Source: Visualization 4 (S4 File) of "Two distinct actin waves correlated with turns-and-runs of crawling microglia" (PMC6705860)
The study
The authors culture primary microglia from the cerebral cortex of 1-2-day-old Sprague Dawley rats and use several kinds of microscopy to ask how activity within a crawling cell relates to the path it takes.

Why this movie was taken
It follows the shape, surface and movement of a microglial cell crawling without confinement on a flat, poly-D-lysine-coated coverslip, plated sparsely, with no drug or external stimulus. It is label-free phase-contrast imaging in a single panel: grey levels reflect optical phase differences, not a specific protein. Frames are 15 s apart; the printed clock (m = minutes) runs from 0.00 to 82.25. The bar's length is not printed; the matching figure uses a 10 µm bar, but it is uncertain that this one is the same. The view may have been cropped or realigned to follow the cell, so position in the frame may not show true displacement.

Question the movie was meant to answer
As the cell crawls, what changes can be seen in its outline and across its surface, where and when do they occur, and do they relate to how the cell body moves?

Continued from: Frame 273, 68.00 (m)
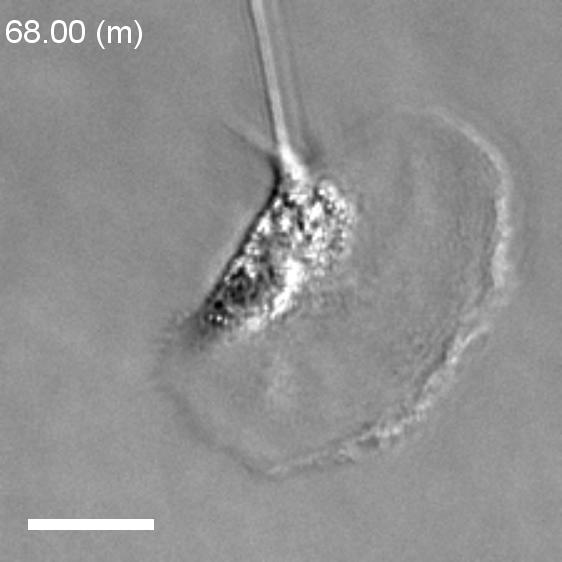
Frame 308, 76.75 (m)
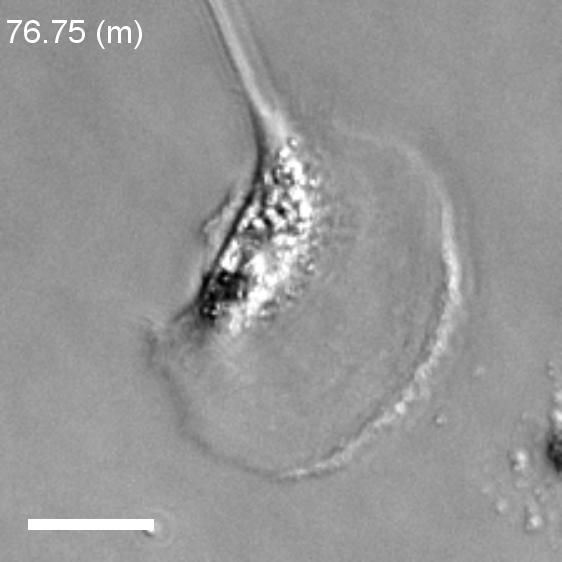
The microglia keeps crawling against its remaining rear strand, which draws the body out into a streamlined wedge. The near-pole shoulder of granules is absorbed, and the strand's base grows into a long, granule-poor cone that slips rearward relative to the cell. This fits a taut, anchored process drawing membrane and cytoplasm from the body. The fine spike beside it shortens steadily and is gone by about 72.50, consistent with a retraction fibre being resorbed.

After 73.75, specks outside the cell drift past the fan while its front rim holds nearly still in the view, so the anchored strand does not halt advance. The sheet narrows toward the near flank, yet front and body remain coupled. Rim folds smooth, coarsen around 75.25, then smooth again without a matching body lurch.

Bands flare just ahead of the body at about 68.00–70.50, 72.00–73.00 and again near 74.25, with little between the first two. Each slides toward the body at about the speed of crawling, so it barely moves over the coverslip. This favours recurrent dorsal ruffles, a few minutes apart, over one persistent band or a wave running outward. The cell keeps a nearly straight course throughout. By 76.75 a small fold, possibly a ruffle, stands along the rear margin, so surface activity is not confined to the front.

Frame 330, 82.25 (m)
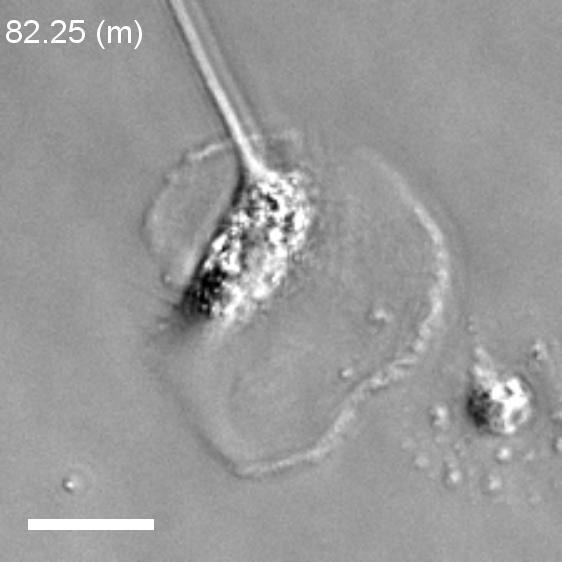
The microglia opens a second lamellipodium at its rear while it keeps crawling forward. The fold on the rear margin lingers as a narrow, hazy veil until about 80.25 and begins to widen by 80.50. By 80.75 it is a broad lobe, by 81.00 it has a sharp rim, and by 81.25 it reaches past the strand's base; it then changes little up to 82.25. Such an abrupt opening, several times faster than the cell crawls, could reflect a raised ruffle settling flat as well as new actin-driven protrusion. The body does not reverse, so rear activity alone does not immediately redirect it.

At the front, the rim notches around 80.50 where it meets stuck specks, then closes ahead of them by 82.25, leaving a shallow dent. Once inside, these specks move toward the body by roughly a fifth more than outside debris does, hinting at rearward transport or early uptake.

The remaining strand stays straight, but its broad cone narrows and the body compacts as its near pole advances more than its far pole. Cortical contraction probably returns cytoplasm to the body, reversing the earlier wedge.

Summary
This microglia crawled throughout by keeping a thin, probably actin-driven lamellipodium ahead of a granule-filled body while its rear holds failed one at a time. It freed its long tail by 2.75 and gathered it in. Measured against the coverslip, its path curved by about 60° up to 14, bent about 45° more between 17 and 21, ran straight until 46, swung about 90° between 46 and 58, and then ran nearly straight again; every turn was toward the near flank. A far arm snapped free at 20.75, after the second bend had begun. The body overran a stuck particle around 22.50, slowed to about half speed from 25 to 32 while the front kept spreading, then sped up again, trailing a tether from what was very probably that particle. A renewed far arm let go at 46.50, as the largest turn started. An outer rear process detached at about 59 and was absorbed by 64.50. The last strand stayed taut, and a second lamellipodium opened at the rear at about 81. Contractility and adhesion failure are inferred from shape and recoil, since no protein was labelled.

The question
Partly answered. The outline changes clearly: the rim ruffles and folds in patches, rear margins become concave between holds and relax on release, and strands recoil. Two kinds of surface pattern appear. Faint stripes parallel to the rim, clearest from about 12 to 40, keep a nearly constant distance from it and do not travel. Brief ridges or bands flare close to the body (43.50–47.75, 51–52, 54.50, 60.75, 63–67, 68–70.50, 72–73, 74.25). The later bands stay nearly still over the coverslip while the body moves toward them; no sustained outward travel was found. Several accompany the 46–58 turn, but others recur during straight crawling after 60, so such a band is not enough to turn the cell. Whether ridges help to bias a turn remains open. Body movement relates best to where the sheet spreads and which holds remain: the front deepened before the body sped up after 32, and near-flank spreading preceded the 46–58 turn, which began as the far arm let go. No single ruffle or release produced a visible lurch.

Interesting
1. The rear lamellipodium opened within about half a minute (80.50–81.00) while the cell kept moving forward. It could be the start of a polarity reversal, or a raised ruffle settling flat. The lobe is certain; its meaning is not. Longer recording with an F-actin reporter and Rac activity sensor would test this.

2. The cell released its holds differently: the far arm's tip jumped by about a quarter of the scale bar in one frame at 20.75 and was then drawn in over two minutes, whereas the thicker arm after 46.50 shortened over about four minutes with no such jump. Strand thickness or adhesion content may set how much is elastic recoil and how much myosin contraction. I am moderately sure of the difference, less of the cause. Laser-cutting strands with and without blebbistatin would separate them.

3. The cell handled particles differently: one stayed stuck while sheet and body passed over it and very probably became the anchor of a membrane tether, whereas specks inside the front by 82.25 moved toward the body about a fifth more than outside debris. The latter could be rearward flow or early uptake; confidence is low. Beads of known adhesion carrying a pH-sensitive dye would distinguish these.

